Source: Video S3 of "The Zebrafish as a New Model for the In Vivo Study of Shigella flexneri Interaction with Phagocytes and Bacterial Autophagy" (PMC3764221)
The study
The authors inject the human gut pathogen Shigella flexneri into living zebrafish larvae, film how the bacteria and the host's phagocytes (macrophages and neutrophils) interact, and test the role of autophagy in defence.

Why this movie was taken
It follows individual macrophages exposed to wild-type (M90T) Shigella; a companion movie uses a strain lacking the type III secretion system. A 72 hours post fertilization mpeg1:G/U:mCherry larva (macrophages red) was injected intravenously with about 3000 to 4000 GFP-Shigella (green), a dose called sublethal. The view is the caudal area, rostral to bottom right, dorsal to top right. White arrows numbered 1 to 5 mark tracked macrophages. Each frame is a confocal maximum projection of 26 planes 2 µm apart, taken every 1 min 55 s. The printed clock starts at 0, which is 20 min after injection, and runs to about 7 h (the caption's stated end time after injection does not quite agree). Scale bar 20 µm.

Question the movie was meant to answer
What happens over time to the tracked macrophages and to the bacteria, in and around these cells?

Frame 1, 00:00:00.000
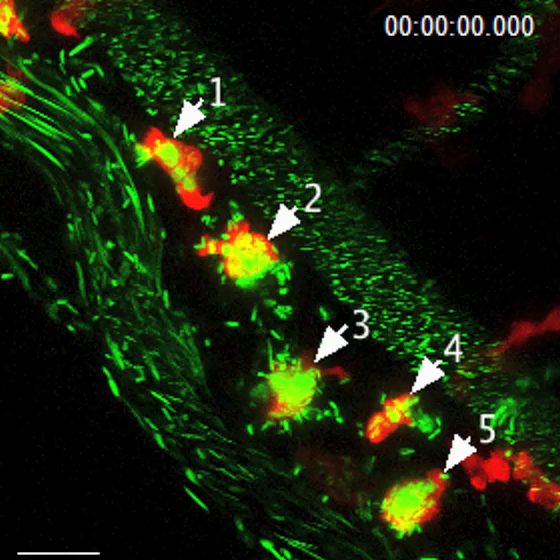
Macrophages in the larva's tail are clearing *Shigella* from the blood, and 20 minutes after injection several are already heavily loaded. The dorsal vessel, probably the caudal artery, sends a branch up between the muscle blocks, and the ventral channel is probably the caudal vein. GFP bacteria fill both as dashes and streaks, so many are still circulating; flow during scanning and summing 26 planes stretch and multiply them, so they cannot be counted. The tracked macrophages sit in the tissue between, where resident phagocytes normally capture particles from slow-moving blood and digest them in acidifying phagosomes.

Wild-type M90T can resist this. In mammalian macrophages, its type III secretion system lets it escape the phagosome into the cytosol and trigger inflammatory death. The experiment asks which side prevails here, cell by cell.

The burdens are already unequal. Macrophages 2, 3 and 5 are rounded and packed with GFP, with rods bristling from their edges, most clearly on 3, suggesting bound bacteria not yet engulfed; a projection cannot fully separate inside from on top. Macrophages 1 and 4 are more elongated and carry less. Macrophage 3 shows little mCherry, perhaps masked by GFP, weakly expressed or already being lost. All five still retain some mCherry, so none has clearly lysed.

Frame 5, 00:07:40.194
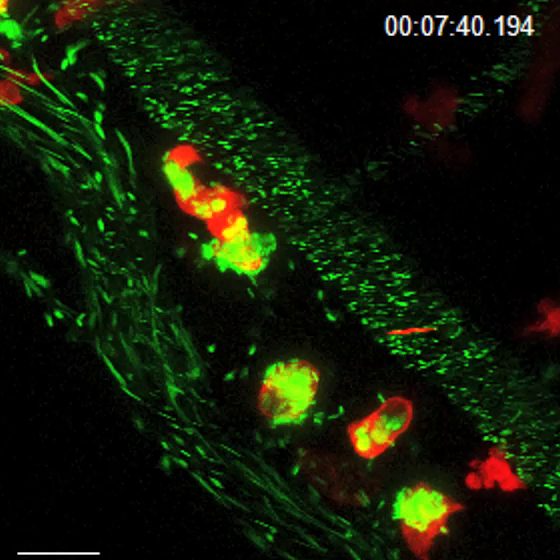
Phagocytosis is still under way: the macrophages are gathering up *Shigella* from the tissue around them and internalising what was stuck to their surfaces. Macrophage 4 shows this best, having taken in the clump that lay against it; its GFP now sits in large, rounded compartments within a smooth mCherry rim, as expected for spacious phagosomes. Macrophage 3 has lost most of its bristling rods and rounded up, and loose bacteria between 2 and 3 are fewer, through capture or drift. An mCherry rim now outlines 3, making masking by its load likelier than loss of the cell.

Macrophage 1 reached 2 within about two minutes and has stayed pressed against it, so their border is no longer clear. It may be drawn by bacteria or host signals; nothing shows fusion or transfer. Around 2, GFP remains clumped at the far edge, probably partly outside. Macrophage 5 still extends protrusions, so a heavy load has not stopped its motility. Both vessels still hold most of their bacteria; GFP streaks are only about a fifth fewer than at the start, a fall too small to separate from changes in flow.

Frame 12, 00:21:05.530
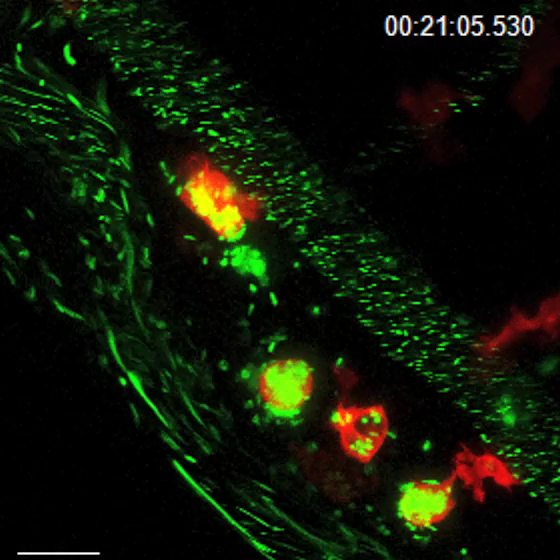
The macrophages are diverging in how they handle their loads. The joined macrophages 1 and 2 stretched caudally along the tissue between the vessels until about 15 minutes, then contracted into one compact mass, leaving behind the clump at 2's far edge. That clump now shows GFP without mCherry, so much of it was probably stuck bacteria never engulfed, though a shed piece of macrophage 2 is possible. The two cells' border is still unreadable.

In macrophage 4, the large GFP masses have broken into separate small spots around a dark space rimmed by mCherry, while the cell keeps changing shape. This fits bacteria being dispersed or degraded in a spacious vacuole, but acid can also dim GFP, so killing is unproven.

Macrophage 5 has withdrawn its broad protrusions and rounded up beside a lightly loaded neighbour, resembling 3, which stays round and packed. Heavy burden may be impairing motility, but both cells retain mCherry, so neither has clearly lysed. Bacteria persist in both vessels, though streaks are about a quarter fewer than at the start, so clearance from blood may be beginning.

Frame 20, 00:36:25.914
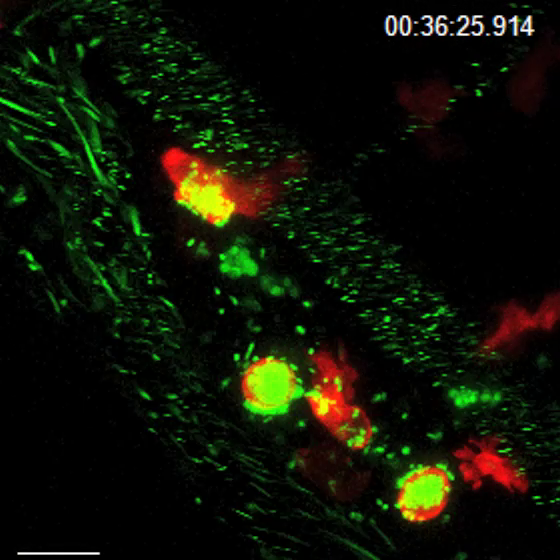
The two most heavily loaded macrophages, 3 and 5, are settling into smooth spheres, while less loaded macrophage 4 stays motile. Macrophage 5 still pushed out an mCherry lobe at about 25 to 29 minutes, then withdrew it and rounded up. In both spheres, GFP now forms a nearly even mass inside an mCherry rim, which could be tightly packed bacteria or GFP leaking from damaged ones into a swollen compartment. This strengthens the idea of impaired motility, possibly preceding death, but the retained mCherry argues against lysis so far.

Macrophage 4, or an overlapping neighbour, extended a thin process dorsally, which later thickened. Its large dark vacuole then shrank from view as the cell elongated toward 3, perhaps because its contents were resorbed or redistributed.

The clump left by 1 and 2 now looks like rounded GFP blobs, and another cluster has become prominent near the dorsal vessel. Both lack mCherry; neutrophils or endothelial cells may hold them, so my earlier "never engulfed" reading is less secure.

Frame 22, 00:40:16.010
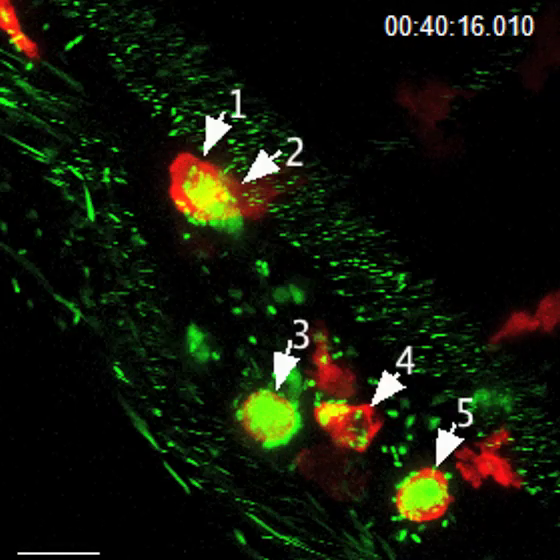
Some of the GFP masses without mCherry appear to be riding in motile cells. The blobby clump near macrophages 1 and 2 stayed put until 38 minutes, then vanished from its place within one frame, while GFP bodies appeared against the pair's edge and nearer the ventral vessel. Another reached macrophage 3's flank. Such moves suit unlabelled phagocytes, probably neutrophils, better than stranded bacteria, though drift is possible and I cannot match each body. This further weakens my "never engulfed" reading.

Macrophage 3 shifted about 8 µm toward the ventral side, still round, and its mCherry rim has become thin and patchy. It may be starting to lose cytosol, or GFP bacteria may be covering it; lysis is not shown. Macrophage 5 keeps its rim and its spherical shape.

Macrophage 4 has shortened and a gap now separates it from the dorsal mCherry body, so the "process" was probably a neighbour. Dark vacuole-like spaces persist inside 4. Another elongated macrophage carrying GFP has entered caudally, which may reflect recruitment or patrolling.

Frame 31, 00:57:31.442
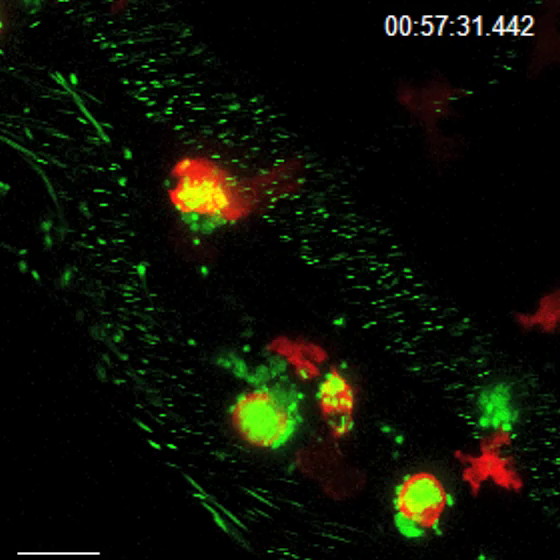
Phagocytes are now gathering around the heavily loaded, immobile macrophages and clearing the tissue between them. The GFP bodies between 2 and 3 moved stepwise toward 3 and now crowd its dorsal flank as rounded blobs without mCherry. This directed gathering strengthens the case for unlabelled phagocytes, probably neutrophils, carrying bacteria. A similar blobby mass has brightened beside 5's star-shaped neighbour, and another appeared against 5 itself within the last four minutes. The latter could be an arriving cell or material expelled from 5, whose mCherry rim remains intact.

Macrophage 3 stays round and keeps a partial rim, so the thinning I noted has not progressed to lysis; covering by bacteria or neighbouring cells is now likelier.

The macrophage dorsal to 4 touched it briefly at about 50 minutes, then crawled over the bodies beside 3, perhaps responding to signals there. Macrophage 4 has shrunk and compacted around bright GFP clusters, which argues against simple progressive digestion. Few loose bacteria remain between 4 and 5. Both vessels still carry many, but GFP streaks in them are down by about 40% from the start, so the blood is being cleared.

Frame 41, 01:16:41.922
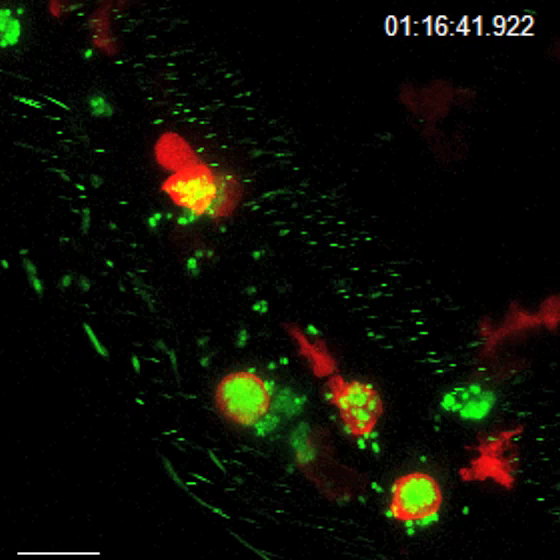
Unlabelled phagocytes are moving among the stalled macrophages. The GFP bodies on macrophage 3's dorsal flank shifted to its rostral side by 71 minutes, and one has since reached the dim mCherry cell beyond. The mass against 5 was gone by 61 minutes, and a fainter body lay beside 5 from about 65 to 75 minutes, then also left. Such visits favour passing cells, probably neutrophils, over material expelled from 5. The body near the star-shaped macrophage repeatedly changed shape and now holds discrete GFP blobs, consistent with bacteria in vacuoles.

Macrophages 3 and 5 remain spherical and packed; 3's rim is again nearly continuous, so its earlier thinning was probably masking by overlying GFP.

Macrophage 4 has re-expanded around scattered GFP spots and touches its dorsal neighbour, so its compaction was temporary. The 1–2 pair withdrew its dorsal process and pushed out a smooth, GFP-free caudal lobe, which could be a large bleb or one of the two cells separating.

Clearance from blood continues: streaks in both vessels are now down by about 60% from the start. The steady fall makes removal of bacteria likelier than a change in flow.

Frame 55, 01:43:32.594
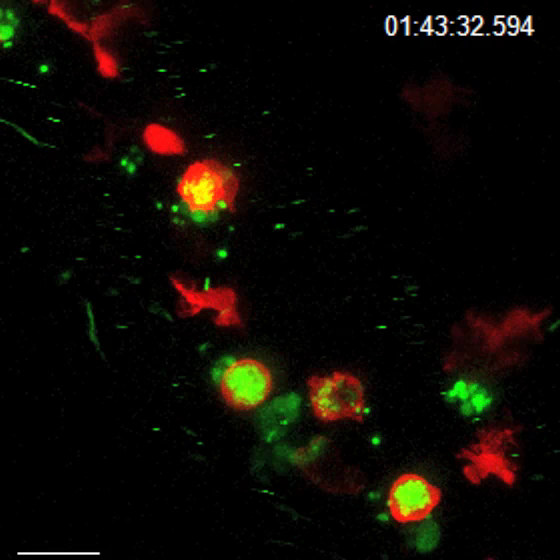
The phagocytes are now getting ahead of the bacteria outside cells. GFP streaks have kept thinning in both vessels and are down by roughly 80 to 90% from the start, so the blood in this region is nearly cleared. Uptake elsewhere in the larva probably contributes too, because the visible cells do not gain an obvious matching load.

Loose *Shigella* between 2 and 3 have also largely gone. The lightly loaded macrophage beside 4 left it, threaded past 3, then crawled caudally through this space, touching bacteria on the way. Unlabelled bodies around 3, and one against 5 since about 86 minutes, now glow diffusely rather than as rods. They are probably neutrophils holding GFP released from damaged bacteria.

The GFP-free lobe has been pinched off from the pair's packed cell since about 1:32, leaving a narrow neck at most. It stays a smooth oval that neither ruffles nor crawls, so a large bleb on a thin tether or a shed fragment is likelier than a separate macrophage; whether the pair has fused remains open. Macrophage 4's GFP has dimmed around a reappearing dark vacuole, consistent with digestion or acid quenching. Macrophages 3 and 5 stay packed and rounded, with intact rims and no lysis.

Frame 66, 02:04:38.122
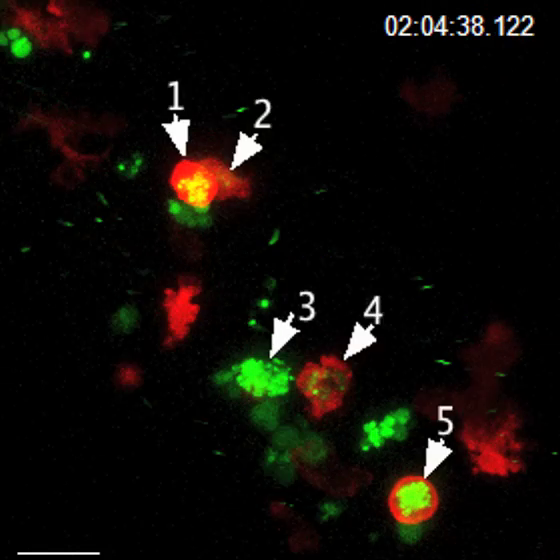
Macrophage 3 has died, almost certainly by lysis. Its mCherry rim was still intact at 2:02:43 and is gone in the current frame, less than two minutes later, with about three quarters of the mCherry signal lost in that one step. Neighbours keep their mCherry, so bleaching or focus is unlikely; cytosolic mCherry probably escaped through a ruptured plasma membrane. The smooth sphere is now an irregular cluster of distinct GFP bodies, so many bacteria outlasted their host and stayed clumped. The long rounded stage followed by abrupt rupture suits pyroptosis, which *Shigella* triggers in mammalian macrophages, but overload or necrosis could look the same.

Macrophage 5, equally rounded and packed, remains intact. Macrophage 4 lies close beside 3's remains, its own GFP still dim and scattered. The blob-filled GFP body near the dorsal macrophage moved ventrally toward 5, starting before the rupture, which supports a migrating unlabelled phagocyte.

The GFP-free lobe shrank and merged back into the pair's packed cell by 2:00:48, which favours a retracted bleb over a separate macrophage. The arrows mark that packed cell as 1 and the dimmer dorsal cell as 2, so the two still look distinct. Circulating bacteria are now rare.

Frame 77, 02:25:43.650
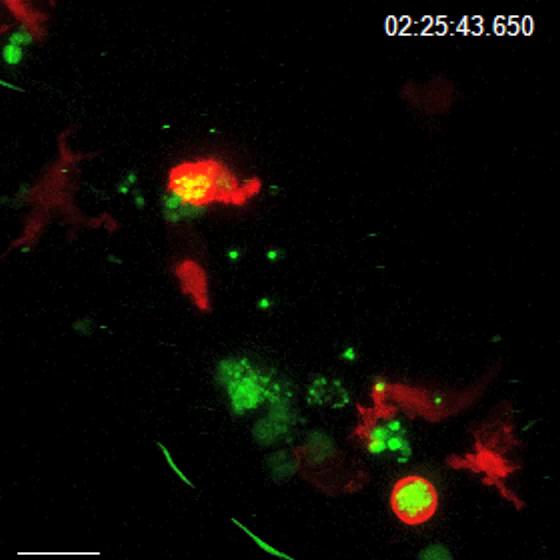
Macrophage 4 has now died as well, again probably by lysis, but less abruptly than 3. Its mCherry fell to about half between 2:04 and 2:18 while it was still changing shape until about 2:12 and then rounded; the remaining outline faded further at 2:19:58 and was gone by 2:21:53. Nearby macrophages keep theirs, so this fits slow leakage or thinning of the cytoplasm before the membrane failed. A loose ring of GFP rods and spots stays where its vacuole was, so my leaning toward digestion was premature: some bacteria kept their GFP. Burden alone therefore does not set the timing: lightly loaded 4 died while packed, spherical 5 remains intact. *Shigella* virulence factors could have triggered death from few bacteria; signals from 3's remains are another possibility.

Those remains are loosening into a dimmer, diffuse mass, consistent with GFP release or unlabelled phagocytes scavenging it. Another macrophage advanced from the dorsal-rostral side before 4 lost its mCherry, and now touches the blob-filled cell near 5. Pair 1–2 still extends a process, so it remains alive.

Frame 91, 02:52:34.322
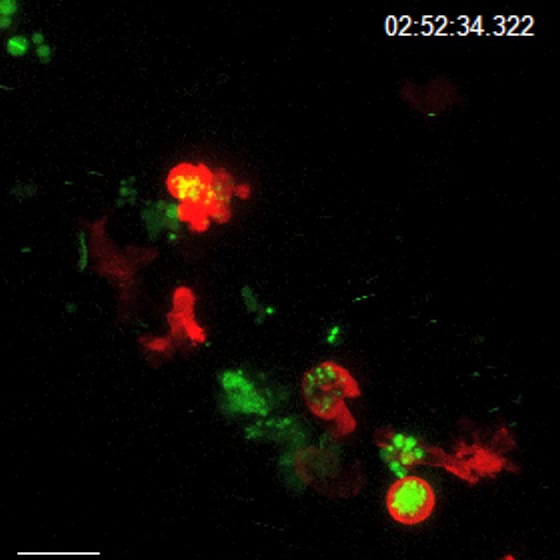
A surviving macrophage has engulfed the remains of macrophage 4, so dead hosts and the bacteria they leave are being cleared by fresh phagocytes. The macrophage that had been touching the blob-filled cell reached the GFP ring with a process by 2:42:59. By 2:46:49 mCherry surrounded the ring, and the spots now sit in a large rounded compartment within that cell. This looks like efferocytosis, although a projection cannot exclude partial wrapping. Uptake may allow killing, but could also hand live *Shigella* to a new host.

Clearance is not automatic: another macrophage contacted 3's remains at about 2:31 to 2:39, then withdrew with no obvious GFP load. Those remains keep dimming and spreading.

Pair 1–2 has withdrawn its process and become covered in rounded mCherry lobes, progressively since about 2:35. This blebbing may signal cortical stress or early death, but retained mCherry argues against lysis. Macrophage 5 remains an intact sphere, now abutted by the blob-filled cell, to which its star-shaped neighbour has just extended a process.

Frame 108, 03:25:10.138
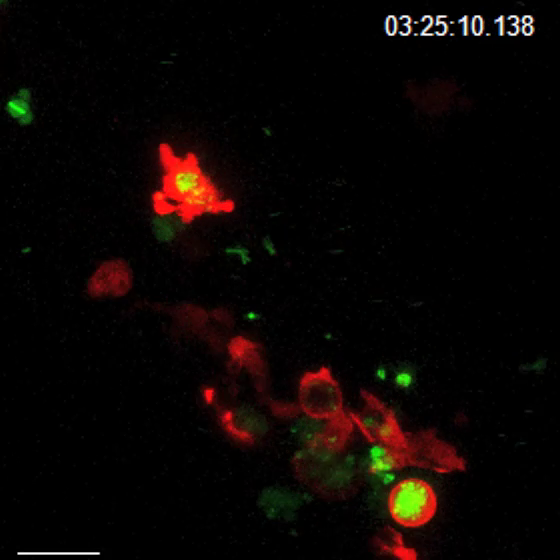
Clearance of dead macrophages and their bacteria is now visibly progressing. In the macrophage that engulfed 4's remains, the GFP spots faded stepwise, bright ones being gone by 3:17, until only a dark, mCherry-rimmed vacuole is left. This fits digestion in a maturing phagosome, although acid quenching would look similar, and the host remains intact.

Part of macrophage 3's remains condensed into a compact GFP body by 3:02. It then shifted caudally and bent, suggesting an unlabelled phagocyte, probably a neutrophil, that had taken up debris. Macrophages repeatedly touched it. Its bright GFP disappeared between 3:21 and 3:23, and mCherry fragments now flank a dim GFP body nearby; engulfment, quenching or departure could explain this. Another bright, compact GFP clump appeared dorsal to these cells at about 3:00 and has stayed there, outside any mCherry-labelled cell.

A macrophage from the ventral side embraced 5 from about 3:00 to 3:10, then withdrew without engulfing it, and 5 is still intact. The star-shaped macrophage now overlaps some of the GFP blobs beside 5, perhaps taking them up.

Pair 1–2's rounded blebs have given way to knobbed arms. With mCherry retained for some 50 minutes since blebbing began, the pair is stressed but not lysed.

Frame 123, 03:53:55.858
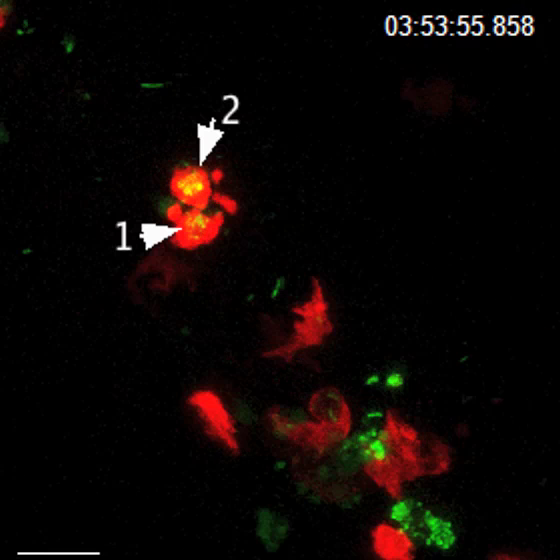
Macrophage 5 has finally died, very probably by lysis. It had stayed a packed sphere for about three hours, but its mCherry rim, intact at 3:38:35, was gone one frame later at 3:40:30 while neighbours kept theirs, so the plasma membrane probably ruptured within two minutes. As with 3, its smooth GFP mass became granular, and by now it has loosened into separate clusters of still-fluorescent bacteria. A rounded macrophage now abuts them, perhaps beginning clearance, but has no visible GFP load. Long rounding then sudden rupture has now occurred in both heavily loaded cells, which suits a pyroptosis-like death without proving it.

Macrophages 1 and 2 have pulled apart into two rounded bodies, each holding GFP, with small mCherry pieces around them. This resembles fragmentation of dying cells, though both retain mCherry and some pieces may still be attached. The packed caudal cell carries arrow 2 and the one with finer, scattered GFP arrow 1, the reverse of 2:04, so the identities within this pair are uncertain.

The macrophage that engulfed 4's remains is intact over an hour later, its vacuole still largely dark. The mCherry "fragments" near 3's remains probably belonged to a living macrophage, now seen there as one elongated cell.

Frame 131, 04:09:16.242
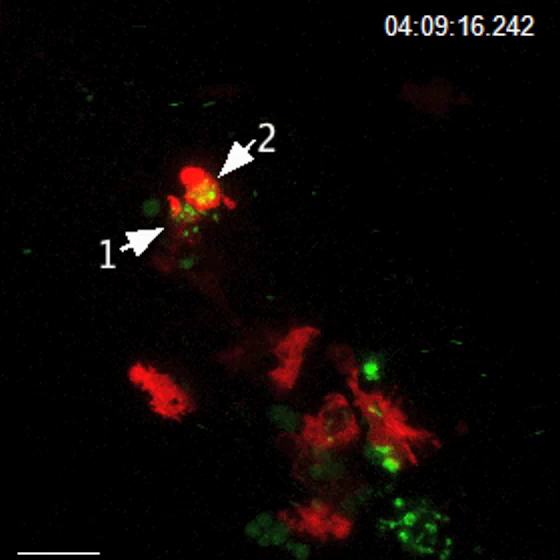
Macrophage 1 has lysed, the fourth tracked cell to die. Its mCherry was still bright at 4:07:21 and is almost gone one frame later, so the plasma membrane probably ruptured within two minutes. From about 4:01 to 4:07 its knobbed surface gave way to a smooth, swollen lobe, which suits membrane detaching from the cortex and osmotic swelling before a pyroptosis- or necrosis-like burst. It leaves a loose scatter of separate GFP spots, so some bacteria or their GFP outlasted the host. The blebbing that began near 2:35 was therefore an early sign of a slow decline with an abrupt end.

Macrophage 2 keeps its mCherry but carries a similar smooth, GFP-free lobe, so it may be failing too. Several "small pieces" around the pair joined into a looped arm at 3:59, so they were not all fragments as I suggested.

Macrophage 5's remains have spread into a loose ring of bright spots. The macrophage abutting them crawled away caudally without visible GFP load, another contact without clearance.

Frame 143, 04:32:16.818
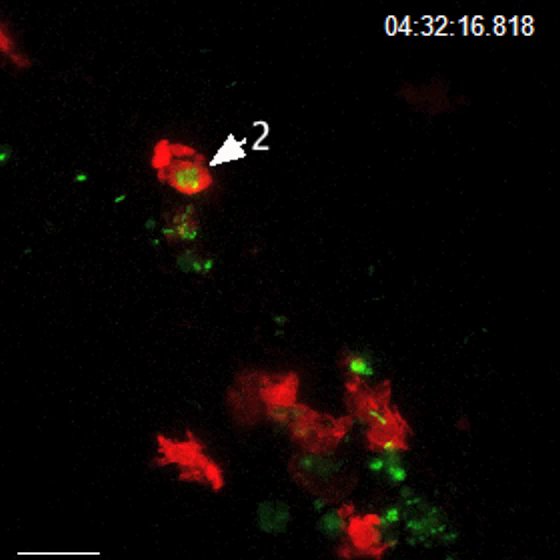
Macrophage 2 outlives macrophage 1, although its surface remains unstable. Its smooth lobe seemed cut off from the body at 4:17, then reappeared as several lobes linked to it. These could be blebs on thin tethers, and they persist around a compact GFP-filled body. My suggestion that the lobe meant imminent failure is weaker: mCherry retention shows no bulk lysis, but not health.

Macrophage 1's scattered remains gathered into two clumps by about 4:17 and still contain distinct GFP rods. Faint mCherry over one may be residual debris or a dim phagocyte collecting it, so clearance is uncertain.

By 4:13 a macrophage had reached macrophage 5's remains. It probably is the cell I said had left, so that departure was temporary. It has since rounded beside them with GFP spots at its edge, while the loose ring has dimmed and become diffuse, consistent with uptake, GFP release or dispersal.

A GFP rod has stayed with the rostral star-shaped macrophage for at least 27 minutes, suggesting a captured, still-fluorescent bacterium, though viability is unknown.

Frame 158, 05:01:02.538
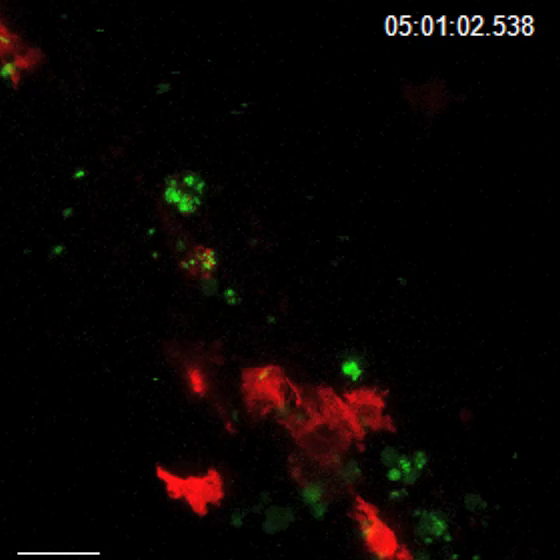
Macrophage 2 has now lysed, so all five tracked macrophages are dead. Its mCherry body and tethered lobes were present at 4:39:57 and gone one frame later, at 4:41:52, while neighbours stayed labelled, which suits membrane rupture and cytosol loss. The persistent blebs were therefore part of a failing state, over an hour before the end. Its *Shigella* stayed as a bright, compact GFP clump, then by 5:01 opened into a round cluster of separate blobs. That could be the remains loosening, or an unlabelled phagocyte, probably a neutrophil, packaging them in vacuoles.

Faint granular mCherry moved rostrally together with one of macrophage 1's GFP clumps, which favours a dim phagocyte carrying it over fixed debris.

Untracked macrophages have converged into an overlapping group between macrophage 5's remains and the caudal cells, and they stay motile with little GFP. The rod in the star-shaped macrophage disappeared by 4:41:52, through digestion, quenching or loss; a rod now lies over a neighbouring macrophage. The blob-filled bodies near 5 persist, so clearance remains incomplete.

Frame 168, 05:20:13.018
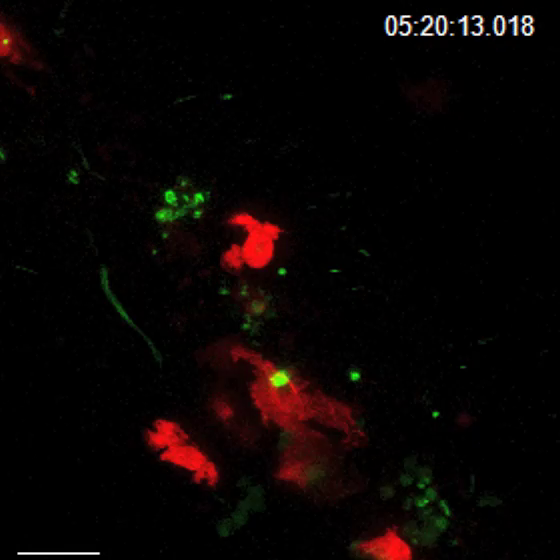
Surviving macrophages keep scavenging, but capture is not yet leading to visible killing. The compact GFP clump lying dorsal to the macrophage group divided before 5:04:52: a small spot stayed behind while most of the signal appeared about 16 µm caudo-ventrally, on a group member. It has since stayed with that macrophage, now overlapping its mCherry, which suggests uptake of clustered bacteria. It remains bright, so there is no sign yet of acid quenching or digestion.

Another strongly labelled macrophage came into view between macrophage 2's remains and the dim carrier of macrophage 1's clump by 5:14:27. It did not visibly touch 2's remains, but extended a process toward the carrier, then rounded up without visible GFP. The carrier travelled rostrally until about 5:10, then stopped; its GFP has become faint and scattered, through digestion or break-up. Macrophage 2's remains are loosening too.

Long, thin GFP threads appeared near the ventral vessel at 5:14 and 5:20, the second about 27 µm long. The first was gone by the next frame, so they are more likely drifting bacteria smeared along their path during scanning than filamentous *Shigella*. Fresh streaks dorsally show the blood is not sterile.

